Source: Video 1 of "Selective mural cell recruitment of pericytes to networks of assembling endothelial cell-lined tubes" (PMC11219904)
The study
The authors mix human endothelial cells with one of two kinds of mural cell (the supporting cells of blood vessels), brain vascular pericytes or coronary artery smooth muscle cells, in 3D collagen gels, and compare how the two mural cell types behave.

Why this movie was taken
It is one of a set of live recordings of these co-cultures. The file has no caption; from the file order and text it is most likely human umbilical vein endothelial cells not pre-treated with VEGF, with pericytes, but no label in the frames confirms this. Mural cells carry green fluorescent protein (green); endothelial cells are unlabelled and seen in the grey transmitted-light image. About five endothelial cells were seeded per mural cell, in serum-free medium with FGF-2, SCF, IL-3, SDF-1α and insulin. Single panel, 10x objective, one image every 10 min, stated to cover 0 to 72 h; no clock or scale bar is visible in the frames supplied.

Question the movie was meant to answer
How do the unlabelled and green cells move, change shape and become arranged relative to each other over time?

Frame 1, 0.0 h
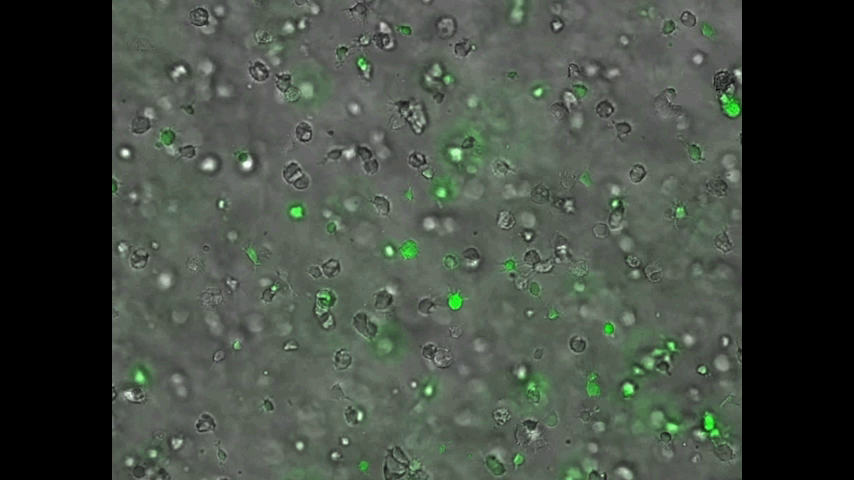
This co-culture rebuilds a capillary wall from dispersed cells: unlabelled endothelial cells, which can form the tube, and GFP-expressing mural cells, probably pericytes, which can coat it. In similar collagen gels, endothelial cells grip the matrix through α2β1 integrin and cut through it with MT1-MMP. Under Cdc42 and Rac control they fuse internal vacuoles into lumens, leaving tunnels in the collagen. FGF-2, SCF, IL-3, SDF-1α and insulin support this. Endothelial PDGF-BB, PDGF-DD and endothelin-1 drive pericyte invasion, while HB-EGF mainly adds proliferation; the pericytes reach the outer tube surface within the tunnels, where the two cell types together lay down basement membrane [PMC9441561]. The recording tests whether these partners find each other and organise, apparently without VEGF priming.

At the start there is no vessel. Both populations are mostly rounded single cells suspended throughout the gel depth, hence the many out-of-focus cells. Unlabelled cells outnumber GFP-positive ones, as seeded. Many cells of both kinds already extend short, spiky processes, so they have probably begun probing and attaching to collagen. A few endothelial cells sit in pairs or small clumps, which could be chance contacts from seeding. Some have pale or hollow-looking interiors, possibly early vacuoles, though transmitted light alone cannot establish that. GFP-positive cells show no consistent alignment with endothelial cells, so mural recruitment has yet to appear.

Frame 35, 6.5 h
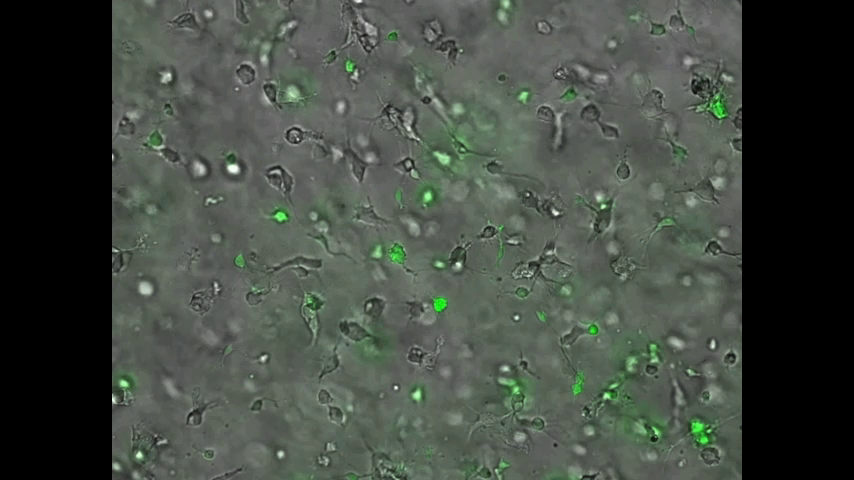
The endothelial cells are leaving the suspended, rounded state and becoming polarised, invasive cells. They stay mostly round for the first two hours, but from about 3 h many stretch into spindle or star shapes with long, thin processes. This delay fits the time needed to build matrix adhesions; Rac- and Cdc42-driven actin and microtubules probably then extend the processes while myosin pulls on the collagen. In the central clump, compact cells have opened into a branched group with radiating arms, a possible start of a multicellular cord.

The mural cells are uneven. Some put out and withdraw processes within an hour and one becomes a thin strand beside endothelial cells, while several of the brightest stay compact. In one encounter, fine processes already link two mural cells to a still-round endothelial cell by about 3.6 h. That endothelial cell then elongates from about 4.6 h until, by 5.3 h, it touches a third, round mural cell whose body barely moves. Contact can therefore start as thin probing processes before either body migrates. These meetings are too few to distinguish PDGF-BB-guided recruitment from chance, and no continuous tube or definite lumen is visible yet.

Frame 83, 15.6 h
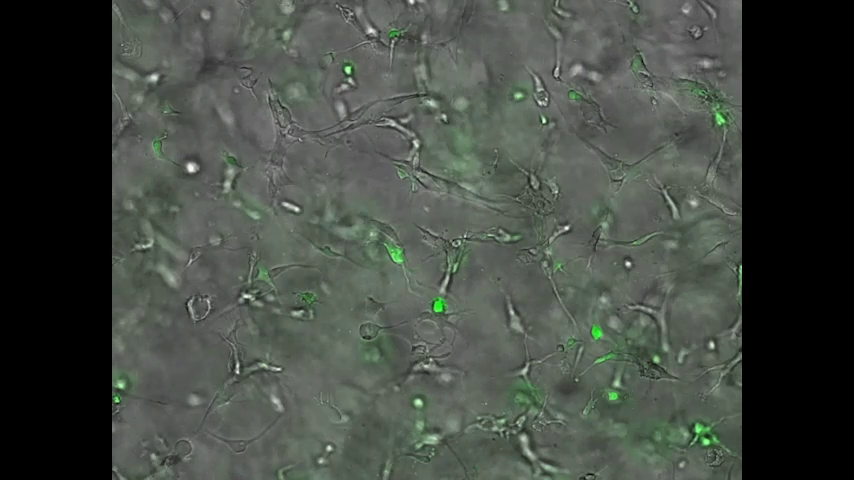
The endothelial cells are passing from solitary invasion to collective assembly. Neighbours in the upper-left group link from about 9.5 h, and by 15.6 h they form a long, branched cord reaching toward the centre, while few rounded cells remain. VE-cadherin junctions probably stabilise these contacts, with MT1-MMP opening paths through collagen and traction pulling cells together. The network is still plastic: at 15.2 h the endothelial cell at the lower end of the broad lower-left cord lets go and becomes a smooth sphere, leaving a thin cord behind. A second endothelial cell, below the bright central mural cell, rounds up over the same 15.0 to 15.4 h. Rounding for division or simple detachment could both look like this. Some segments look wide and pale, but a lumen cannot be confirmed.

Mural cells respond later and unevenly. Several become spindles, some lying along endothelial branches, and one long-compact cell elongates only between 14.1 and 15.6 h. A bright central cell barely moves while an endothelial branch arrives beside it. The earlier endothelial contact with a round mural cell proved transient: the endothelial cells rearranged and left it largely alone. Mural association is therefore beginning, but stable recruitment or coating is not established.

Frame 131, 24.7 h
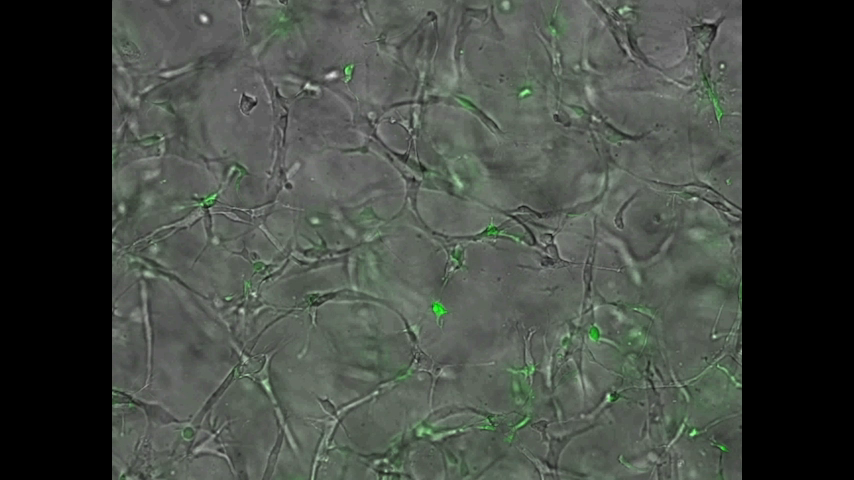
The endothelial cells are joining local cords into a network, still dividing as the interval opens and remodelling throughout. The lower-left endothelial cell that had rounded is two adjoining cells by 15.8 h and both flatten back into the cord by 16.5 h, so the rounding was probably mitosis; the one near the centre likewise becomes two bodies by 16 h. In this culture system endothelial proliferation stops as tubes form [PMC9441561], which would suit divisions this early.

Separate groups now connect through long, curved strands around open collagen. Joining and pruning run together: a lower-central cord lengthens after about 18 h and meets a branched node, while the long upper-left cord thins and loses its broad link toward the centre by 23 h. Traction and junction turnover probably drive this. Several strands have parallel, tube-like edges, but one near the right-hand round mural cell widens near 20 h and narrows again, so width alone does not prove a lumen.

More mural cells are spreading. The compact lower-right cluster starts to break into separate thin cells at about 17 to 19 h, and others stretch along the lower cord or sit at branch points, consistent with PDGF-BB recruitment or shared matrix guidance. Two bright cells barely move; the central one loses its endothelial contacts, so proximity alone does not secure association.

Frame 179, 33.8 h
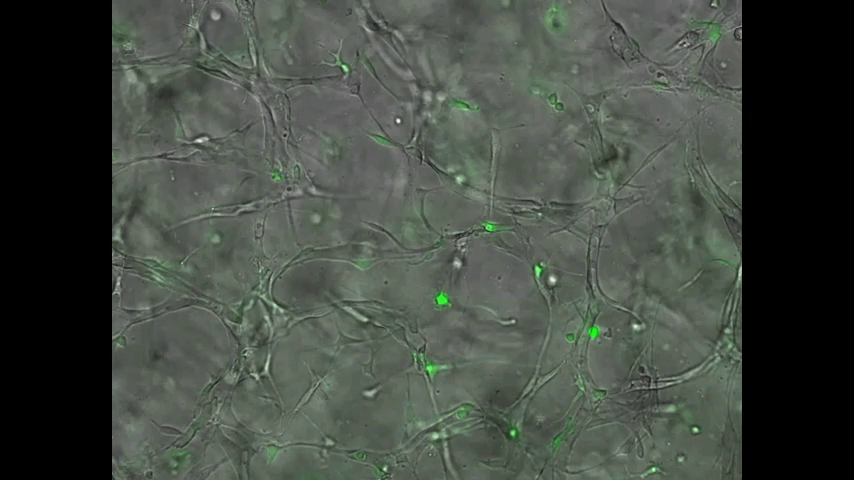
The endothelial cells are consolidating their strands into longer, wider cords while still rerouting them. On the right of centre, separate spindles present at 27.7 h give way by 29.3 h to a curved branch rising from the lower cord, which then extends toward the upper network. Several cords now have widely spaced parallel edges, consistent with lumens forming by vacuole fusion in MT1-MMP-cut tunnels but not proof of them. Older links, such as the small upper-central loop, have gone.

Some mural cells now keep their partners. One stays on the central cord throughout, sliding along it and thinning, and another spreads at the lower-central node from about 29 h and remains there. What is probably a single motile mural cell goes from long and hooked to triangular to compact. It arches a process onto the tip of the rising endothelial branch by 29.8 to 30.2 h, and as it compacts the branch tip extends until it lies against the mural cell body from about 33 h. Here the mural cell makes the first contact and the endothelium then closes the remaining gap. PDGF-BB could sustain such associations, but coverage is patchy, and the bright central cell remains isolated despite extending short processes.

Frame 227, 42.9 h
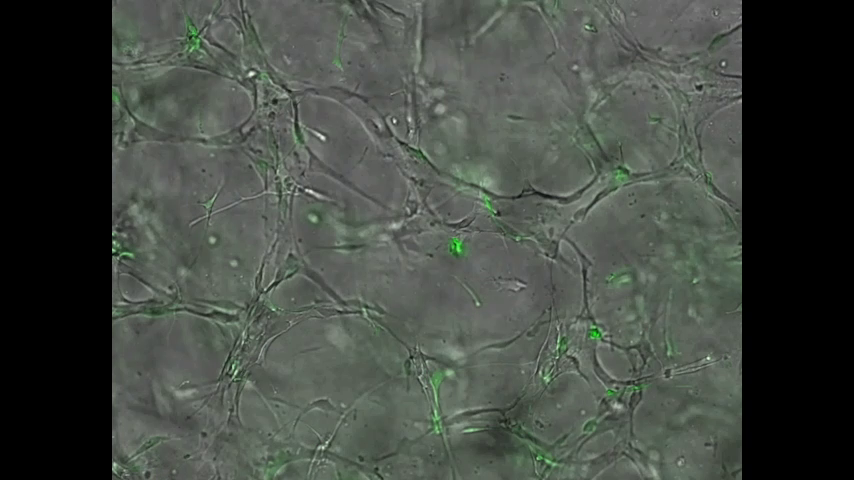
The mural cells are becoming more engaged with the endothelium, and the clearest convert is the bright central cell that had barely moved for over a day. By 36.9 h an unlabelled strand reaches down from the central node toward it; the cell then stretches along this line and, between 39.9 and 41.4 h, moves up to the node and spreads. This order suggests that contact or a collagen tunnel opened by endothelial MT1-MMP gave it a path, perhaps with PDGF-BB as the attractant; neither was measured.

Association still varies. The lower-central mural cell keeps its place and lengthens along its cord. The one on the rising right-hand branch first lengthens along it and holds a thin process across to the neighbouring cord at 36.9 h. From 38.4 h its body follows that process, crosses the cord by 39.1 h and travels about four body lengths in 1.5 h before leaving the focal depth at about 39.9 h, so endothelial contact did not anchor it. The right-hand cell stays compact.

The endothelial cells keep rerouting: that branch shortens by 41.4 h. The smooth, wide loops at 42.9 h appear across the field at once, so a focal shift probably exaggerates the remodelling, and lumens remain unproven.

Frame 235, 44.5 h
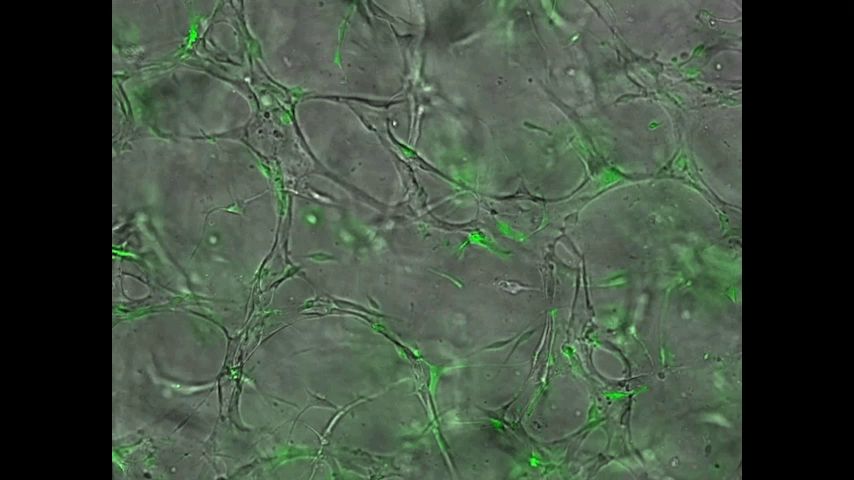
The network loses a mural cell, probably by death, while one endothelial link breaks and another forms. The right-hand mural cell, compact beside its endothelial strand since the start, stretches into two lobes at 43.3 h, turns granular by 43.7 to 43.9 h, and from 44.1 h only scattered GFP-positive specks among dark granules mark its place. A neighbouring loop and mural cells stay sharp, so focus does not explain this; apoptosis fits the fragmentation, though no death marker was used.

The endothelial cord running from the central node to the right-hand loop is continuous at 43.5 h but parts by 43.9 h. The mural cell stretched along it shortens into the gap, as if it lost its track, perhaps through junction failure under tension. Meanwhile an endothelial strand rises from the lower right and joins the loop by about 43.9 h, and by 44.3 h a mural cell has run a thin process along it.

The bright central cell is compact again until 43.5 h, so its earlier spreading was not the stable conversion I suggested. It then fans out processes and shifts toward the broken cord within an hour. Released tension or PDGF-BB could trigger this. The lower-central mural cell keeps its place. GFP brightens across the field at 44.5 h, an imaging change.

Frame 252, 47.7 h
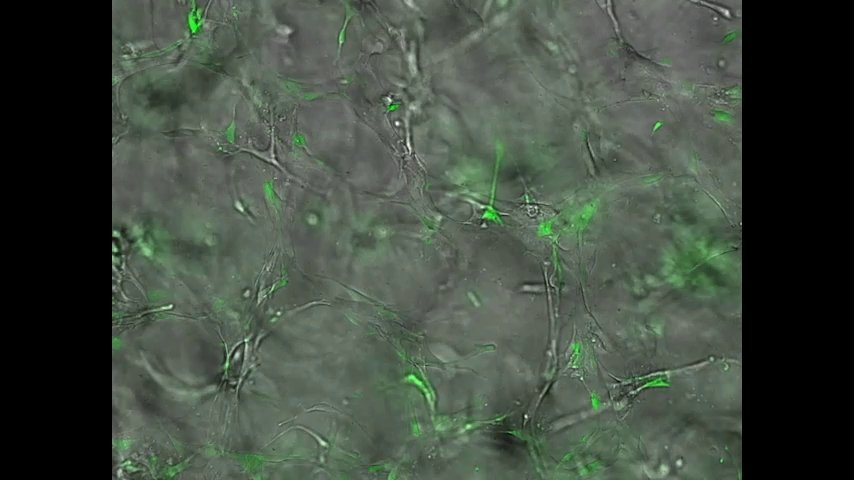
The mural cells are gathering at an endothelial junction, at the top of the vertical cord right of centre. The bright central cell leaves the open collagen, reaches the neighbouring endothelial strand by about 45.6 h, and from 46.5 h holds a long, straight process beyond it. Its partner moves to the cord's top by 46.0 h and rounds up there, while the mural cell at the right-hand node stretches toward it. Another thin mural cell follows the cord's side. Endothelial PDGF-BB, or shared matrix tracks and tension, could draw them together; following a strand does not separate these. The lower-central cell keeps its place, and dark granules remain where the right-hand mural cell fragmented.

Beside this junction, a branched unlabelled cell draws into a compact, spiky body by 47.1 h, perhaps by myosin-driven retraction or early death.

The wide endothelial loops fade at 44.6 to 45.0 h, are back at 45.2 h, fade at 45.4 h and return at 45.6 h, so focus, not regression, explains their loss. A continuous strand spans the broken cord again at 45.2 and 45.6 h. The loops had been sharp when it parted, so the endothelial cells have probably rejoined it, although a strand at another depth could look the same.

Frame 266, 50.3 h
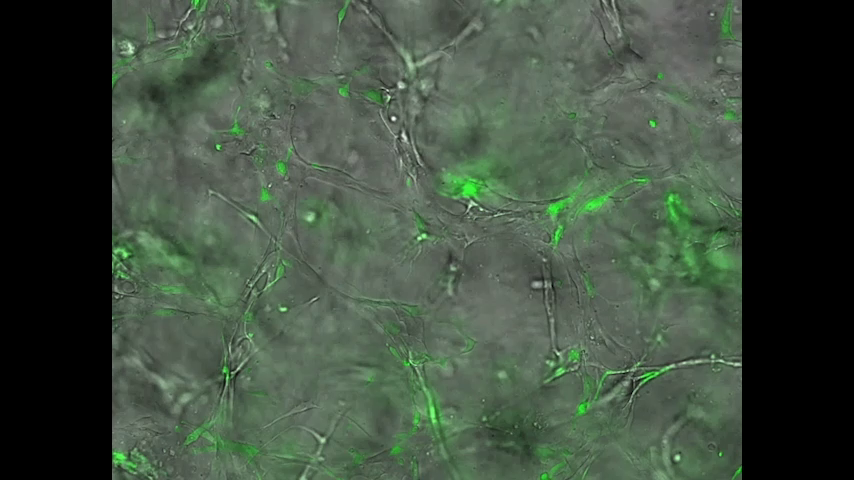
The endothelial network is holding its main links, and several mural cells now lie along it rather than merely nearby. The wide loops recur at 48.6, 49.0 and 50.0 h in similar positions, so they persist through the focus changes and their disappearance is not regression. At the junction above the vertical cord, three mural cell bodies stretch into a line along the endothelial strand by 50.3 h. Another appears at the cord's lower end from about 49.4 h, probably the one that lay at its base earlier. The lower-central cell straightens along its own cord. Shared tracks or PDGF-BB could explain this alignment; coating is not resolved.

The central mural cell does the opposite: it keeps its long process until 49.0 h, then shortens it and spreads just above the strand, probably by detachment and myosin-driven retraction.

The compact, spiky cell I thought might be dying is no longer distinct from 48.6 h, where a continuous strand now runs; it may have re-elongated, though its fate is unresolved.

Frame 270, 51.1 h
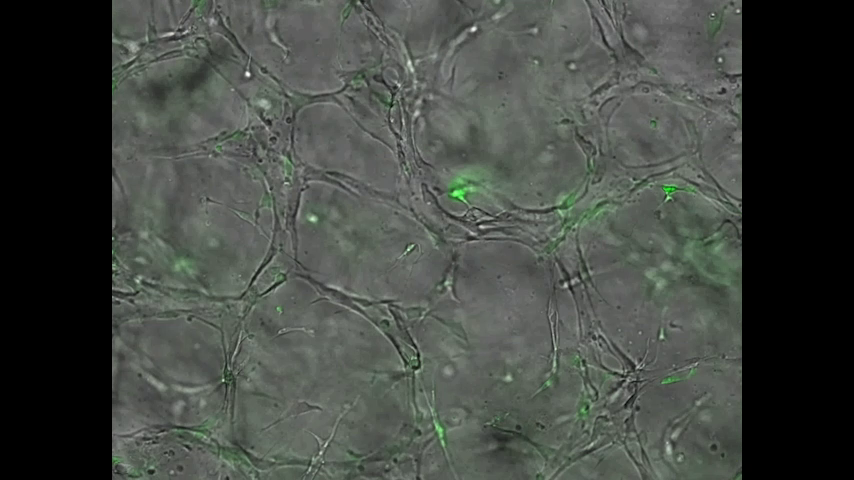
The endothelial cells are holding a connected network of broad, multicellular cords around open collagen, and the mural cells are changing shape on it. The wide loops return by 50.7 h across the whole field while GFP dims everywhere, so a focal or exposure shift, not sudden growth or loss of mural cells, explains both. Within this steadier view from 50.7 h, the loops barely change. Their paired edges and pale interiors fit tunnels or lumens but could also be flattened cell sheets.

The clearest event is on the right: a compact mural cell becomes triangular by 50.9 h and, by 51.1 h, sends a thin process along the neighbouring endothelial strand. Rac-driven protrusion, guided by PDGF-BB or the strand's matrix, could do this. The mural cells at the junction above the vertical cord stay aligned with the endothelium, and the one at the cord's lower end keeps a thin tail beyond it. The central mural cell draws in its broad fan but keeps a short foot toward the strand, so it may be re-engaging.

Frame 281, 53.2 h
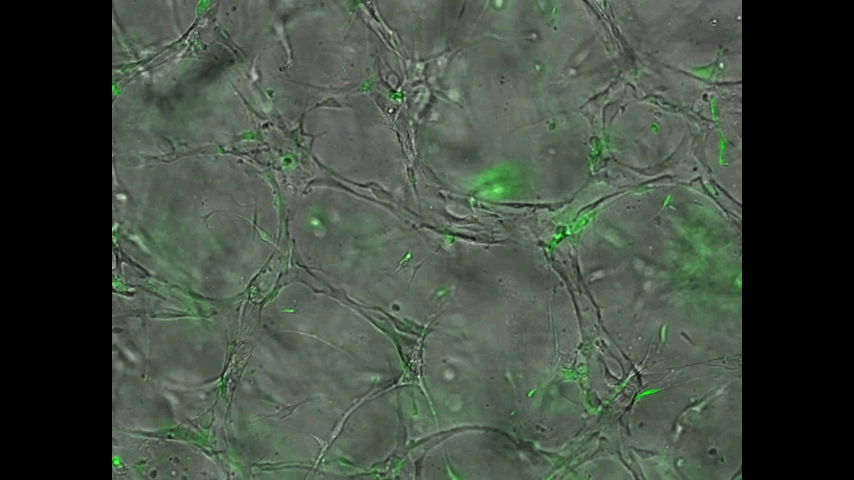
The endothelial cells are strengthening junctions by sliding along existing strands. One leaves the underside of the central strand and joins the lower-central node by 52.4 h, while another reaches up from the lower left and links to the same node. Beside the vertical cord, a slender unlabelled cell moves its body down its own thin track into the cord's base by 53.2 h, leaving a fine trailing strand. Adhesion to matrix and neighbours, with myosin pulling the rear forward, probably drives this.

Mural cells follow similar routes. The one at that slender cell's lower end draws in its tail and merges with the group at the cord's base by 52.4 h. The right-hand cell stretches along its strand at 51.5 h, then travels up it, leaving a small GFP-positive spindle behind, either a shed fragment or a separate cell. PDGF-BB or pre-cut tunnels could guide both.

The central mural cell blurs and drifts from the strand, so the re-engagement I suggested is not supported.

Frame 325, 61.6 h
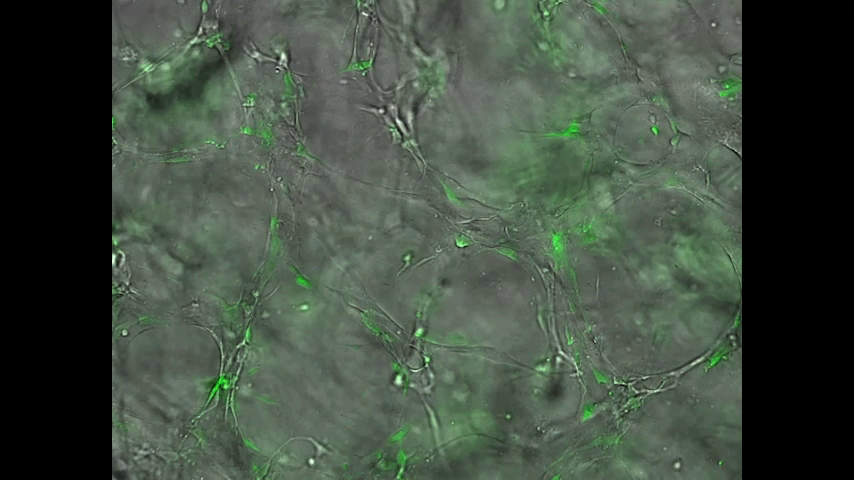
The endothelial network is maintaining its main cords while it drops a side branch and narrows an opening. The column joining the lower-central node from above is clear again by 54.3 h and carries a GFP-positive segment partway along, so a mural cell rides on it or forms part of it. It looks beaded at 57.0 to 58.7 h and is largely gone by 60.2 h, probably by retraction or breakdown, leaving GFP-positive remnants. A thin strand growing sideways from the same node persists and, by 61.6 h, reaches toward the vertical cord. Endothelial cells bordering the small upper-right opening close in on it: an irregular space at 53.2 h becomes a nearly circular one about a quarter narrower by 60.2 h. Cortical tension or spreading cell edges could do this.

Mural cells stay associated but change position. The line at the central junction compacts by 60.2 h, then sends a process down the vertical cord by 61.6 h, where others already lie lower along it. Another, seen from 57.4 h, stays along the strand beside the circular opening and becomes star-shaped. Shared tracks or PDGF-BB could hold them there.

The abrupt thinning of several cords after 60.2 h is probably a focal shift, not regression; lumens and mural coating remain unresolved.

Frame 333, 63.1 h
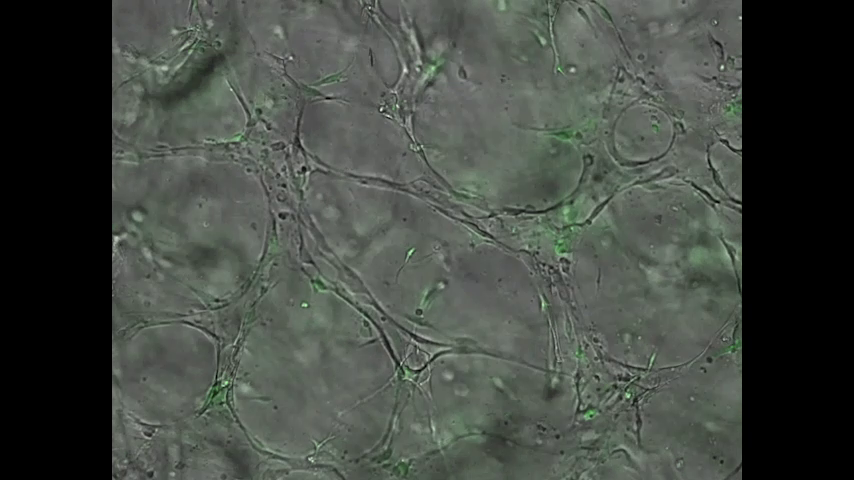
The endothelial cells are sustaining an established network rather than breaking it down. Their broad, connected cords return by 61.7 h, fade again at 62.7 to 62.9 h and are back at 63.1 h in the same places. This supports the focal explanation for the earlier thinning. The sideways strand from the lower-central node now appears to meet the vertical cord, although depth could mimic contact.

The clearest real change is a mural cell bridging two endothelial supports. At upper left of centre, it shifts its body from the foot of an endothelial strand into the open collagen and stretches toward the neighbouring branched node. Another mural cell already sits at that node, and by 63.1 h the two nearly touch, so the mover spans the gap without having fully changed partner. On the right, a mural spindle inside the large opening slides slowly toward the lower cord and reaches its edge in projection. Actomyosin-driven migration probably carries both, guided by endothelial PDGF-BB, strained collagen fibres or, for the first, the mural cell ahead. Mural attachment thus remains exchangeable even this late, while the mural cell at the central junction stays there as it changes shape.

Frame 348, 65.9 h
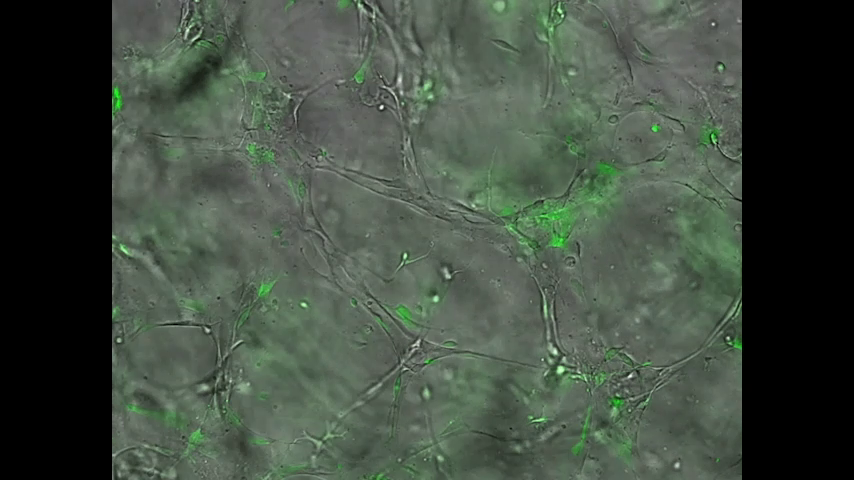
The endothelial cells are keeping the main network while remodelling its nodes. The broad cords return at 65.0 to 65.4 h after fading, so focus again explains their loss. At the lower-central node, the small round opening becomes angular from 64.6 h and is a narrow slit by 65.9 h, beside a straight strand to the lower left that was already there. Actomyosin tension could be drawing the borders together, but the focal depth changes over the same frames, so closure is not established.

Mural cells keep moving between supports. The one reaching toward the upper-left node does not transfer. At 63.6 to 64.0 h it and the mural cell at the node form one long GFP-positive bridge; its body then draws back to the upper-central strand by 65.2 h and stays there to 65.9 h. Myosin contraction toward its older, stronger adhesion would explain this. An endothelial process extends from that node and appears to bridge toward the same strand, perhaps using the mural cell's track or shared collagen tension. Another mural cell slides steadily down the diagonal cord and broadens near the lower node. PDGF-BB may keep such cells near endothelium without fixing them, while mural cells at the central junction remain clustered.

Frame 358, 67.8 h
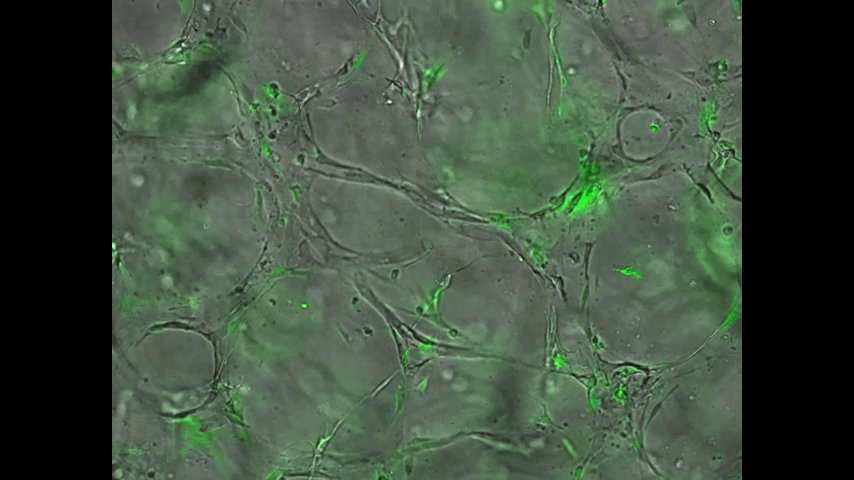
A second connection appears beside the vertical cord, and a mural cell seems to be part of it. A spindle lies alone there at 65.9 to 67.1 h; it is weakly GFP-positive, so it is not the earlier unlabelled slender cell. From 67.3 h it sits end to end with an endothelial strand, giving a long, thin line from near the central junction toward the cord's base, although a focal shift may have exposed a strand already present. Rac-driven protrusion along a pre-cut collagen track could build such a link, with the mural cell as scaffold or follower.

Meanwhile the mural cells at the central junction consolidate. They draw in their downward foot and, between 66.9 and 67.3 h, gather into a compact streak along the endothelial strand leading up toward the circular opening. Myosin contraction probably does this, with adhesion or PDGF-BB keeping them there; their brightening is partly field-wide. Near the lower-central node, another mural cell stretches from the open collagen toward the cord.

The link from the upper-central strand to the main cord fades from 66.5 h, so its loss may be focal. At upper left, the endothelial process now ends at the mural cell, making the bridge I suggested uncertain.

